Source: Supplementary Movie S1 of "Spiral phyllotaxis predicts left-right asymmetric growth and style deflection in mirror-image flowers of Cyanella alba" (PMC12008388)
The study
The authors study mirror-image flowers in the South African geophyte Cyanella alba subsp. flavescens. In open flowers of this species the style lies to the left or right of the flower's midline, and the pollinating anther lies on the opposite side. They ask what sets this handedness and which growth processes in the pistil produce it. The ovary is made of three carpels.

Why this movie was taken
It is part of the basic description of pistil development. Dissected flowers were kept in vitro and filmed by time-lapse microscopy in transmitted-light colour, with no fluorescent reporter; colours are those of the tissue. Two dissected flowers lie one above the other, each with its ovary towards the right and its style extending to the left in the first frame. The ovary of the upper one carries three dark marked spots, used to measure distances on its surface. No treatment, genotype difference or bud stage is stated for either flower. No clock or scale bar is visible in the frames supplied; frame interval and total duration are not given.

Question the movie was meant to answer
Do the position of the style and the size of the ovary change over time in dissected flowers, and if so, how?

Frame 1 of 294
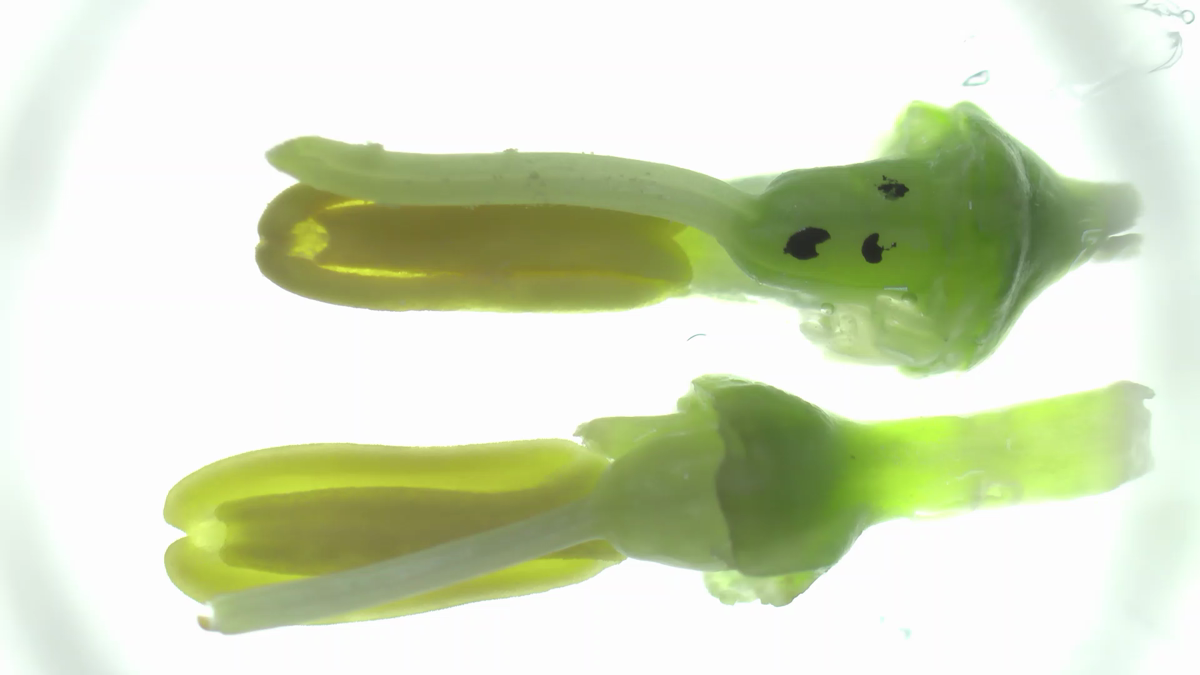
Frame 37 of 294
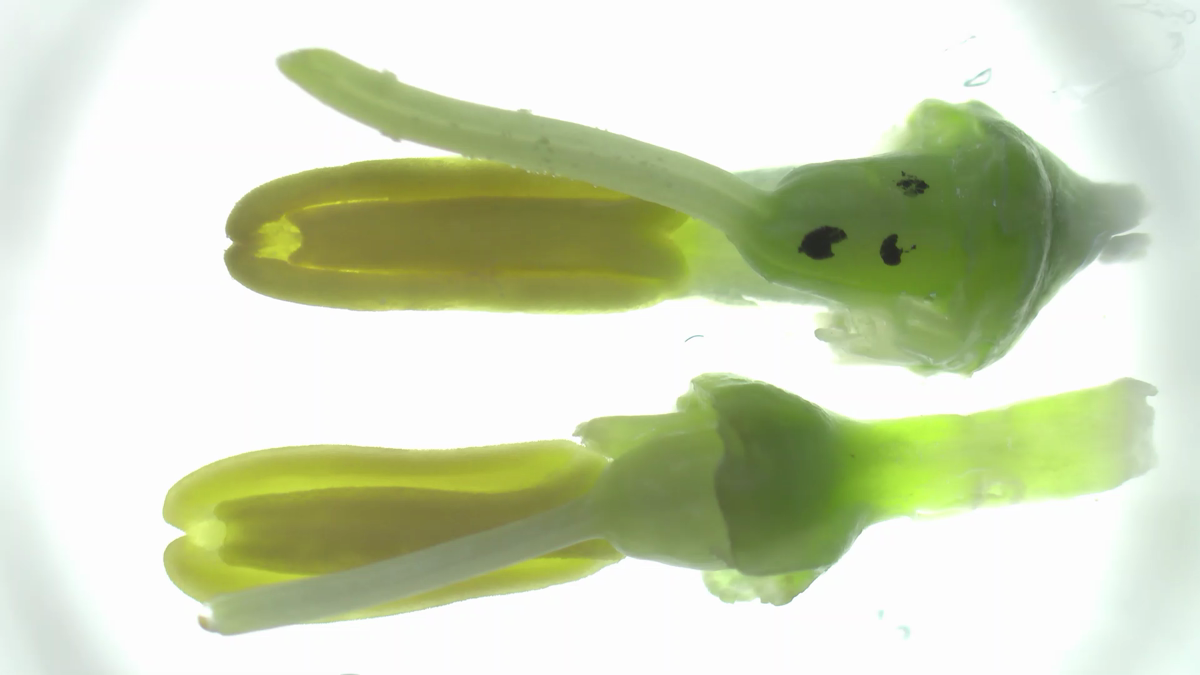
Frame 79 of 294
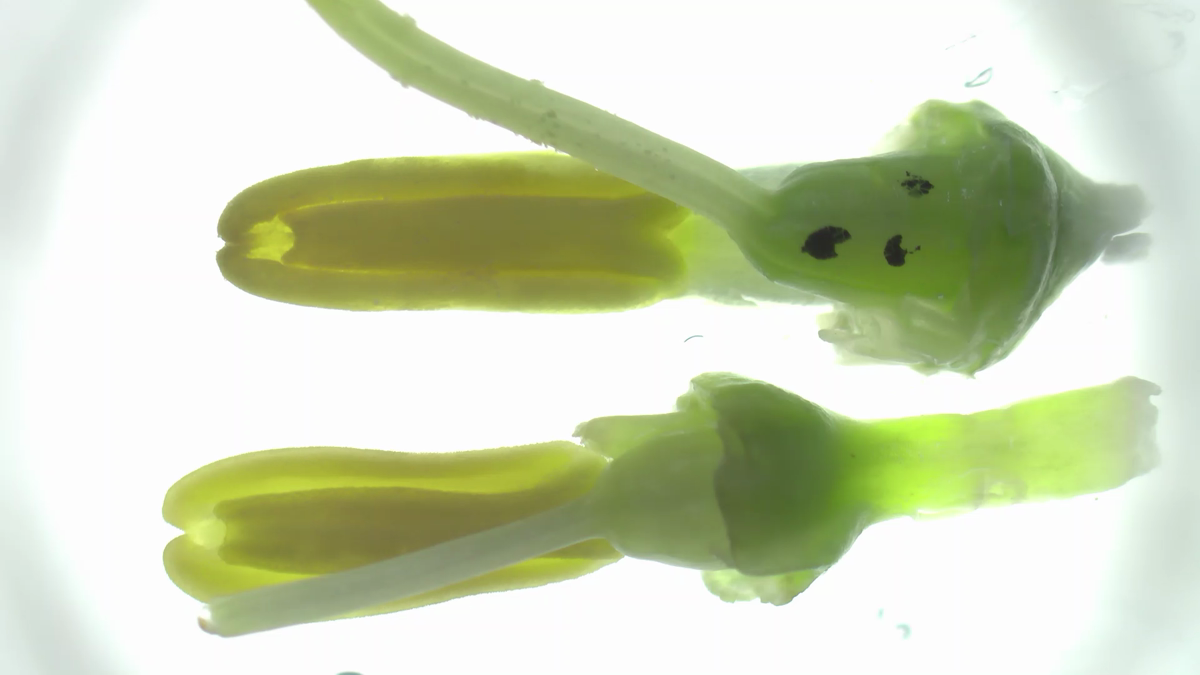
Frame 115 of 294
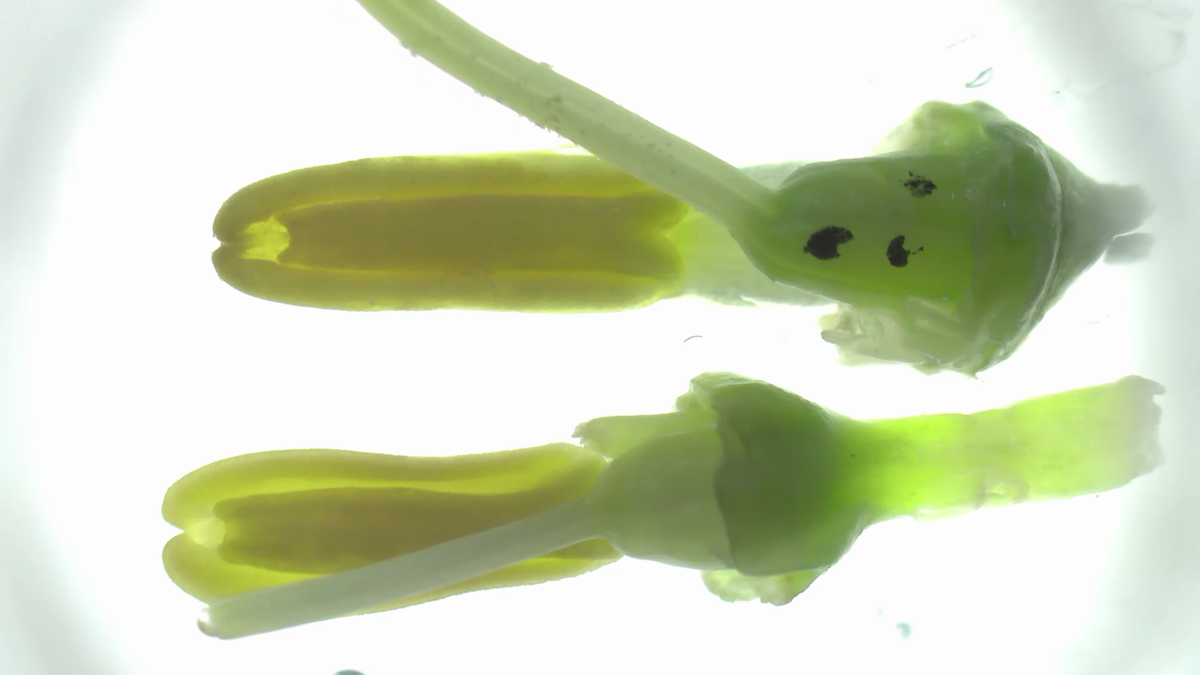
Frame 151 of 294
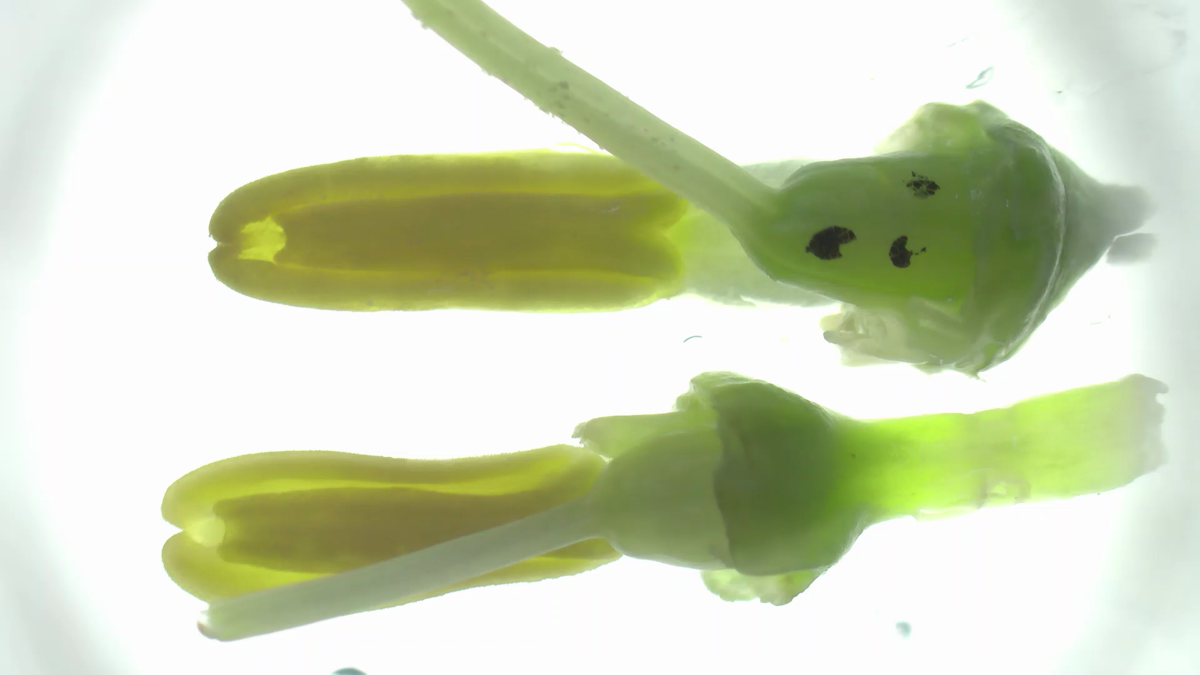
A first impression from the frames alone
An excised style swings out from alongside its anther by about fifty degrees while elongating. Seen: the style starts along the anther flank, clears it by frame 37 and carries its tip out of view by about frame 66-75. It keeps turning the same way, quickly at first and then slowly, to the last sheet. Surface bumps move apart, including on the outer flank, and the ovary spot pattern turns only 1-3 degrees. Established: a fixed plant organ bends lastingly when one flank expands more than the other. Inference: the anther-facing flank grows faster and the machinery stays inside the isolated flower, needing no stem, pollinator or intact perianth. Water loss on the outer flank fits the fast, elongating phase poorly.

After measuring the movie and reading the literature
Deflecting style tilts at base and straightens itself
In one of two dissected flowers the style swings roughly 45 degrees away from its anther, as the paper reports, but only about half of that turn is at the ovary; the rest comes from the lower style losing, then reversing, a bend, with its anther side lengthening more.

Cyanella alba flowers point the style left or right. Does the style in this dissected flower swing because its own anther-facing flank outgrows the other?

First, what is untested: cause. There is one swinging flower of two, one view, no dead control and no flank cell lengths.

The swing is real. Relative to marks on the ovary, the style 120-160 px from its base turns 44.5 degrees while the ovary marks turn about 3. The lower flower's style moves 0.4 degrees before the cut. Two corrections: a hard cut at frame 187 adds 9-11 degrees in one unfilmed step, leaving 30 degrees filmed smoothly before it; and the style is not excised but stays on its ovary.

Where does the turn happen? The base edge turns 20 degrees, the edge 120-160 px out 44.5. So about 45% is tilt at the ovary junction and 55% shape change in the lower style. That style starts bent back towards the anther by 13 degrees, is nearly straight by frame 184, and ends bent 11.5 degrees the other way. I then followed surface marks in the basal style from frame 40 to 184: outer marks separate by about 0-1.5%, midline marks by 5.5-6%, marks nearer the anther by 6.6-7.9%. That supports more lengthening on the anther side. It does not prove growth, as any unbending gives such a gradient, though the outer side did not shorten. Marks at the anther edge itself could only be picked by hand, the distal style showed no difference, and my earlier 12% for the outer flank is withdrawn.

The paper already reports this swing, calls it hinge-like and attributes it to carpel 1 outgrowing carpel 2, with carpel lengths and auxin reversal in support. That explains the base tilt and contradicts placing the whole cause in the style. A peer reviewer noted the changing style curvature; the authors replied that open styles are nearly straight, so any style share looks small. This flower, and the curved mid-stage style in Fig. 3A, suggest a gap in that reply: a style that begins bent backwards can end straight and still have added many degrees.

Growth, recovery after release from the bud, and swelling all remain possible; ovary spacing rises before the swing (half by frame 28 against 58-64). Passion fruit styles also lose an S-bend while moving. This is a quantitative footnote to a reported movement, not a new phenomenon.

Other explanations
Rigid style hinged at the ovary (paper's wording): contradicted in this flower; base edge turns 20 deg, 120-160 px out 44.5. 5%.
Recovery of a style held bent in the bud: fits the backward start and fast-then-slow course; overshoot and net midline lengthening argue against purely elastic recovery, not against growth-based straightening. 35% as main cause of the style share.
Water uptake after dissection: ovary spacing reaches half its pre-cut change by f28, the swing by f58-64; anther length also rises early (rough edge estimate). Plausible contributor, gives no direction by itself. 30% as contributor.
Drying of the outer flank: outer marks change -0.4 to +1.5%, so no clear shrinkage; the reader's argument from outer-flank elongation is weaker than stated in the basal style. 4%.
Rolling or handling: spot axis 3.4 deg, spot spacings at most about 2% at the cut; does not explain the filmed 30 deg, but handling, lost time or view change may explain the 9-11 deg jump. 5% for the whole swing.

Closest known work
PMC12008388 (opened; source) is nearest: same movie and swing, cause placed in the ovary, curvature change raised in its review file. Left as new: the angle split and the basal flank strains, in one flower. PMC12574184 (opened): passion fruit styles lose an S-bend as they move, and the authors say spatial bending may primarily come from it; no left-right deflection or isolated flower, lignin proposed. PMC8468202 (not opened, abstract): Alpinia style movement genetics. PMC12918842, PMC10809052 (not opened, abstracts): pollination in enantiostylous plants. Six searches showed no such split.

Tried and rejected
Patch tracking slid along edges, and for O3, M2, I6 and early I marks also after band-pass filtering. Full-style colour segmentation dropped for the outer edge. The plot in a check added ovary rotation instead of subtracting it; a check is correct. O2-O3 +12% withdrawn. Automatic matching of the anther-edge pair Ia-Ib failed (scores down to 0.13; results from +6.2 to -3.4%), so its +9% rests on hand picks. Marks cover about 60-140 px segments at different places, not exactly matched flank lengths. Spot 3 starts from a doubtful value, so the paper's 14%/10% was not formally re-tested. Anther length is threshold-dependent and jumps at the cut.

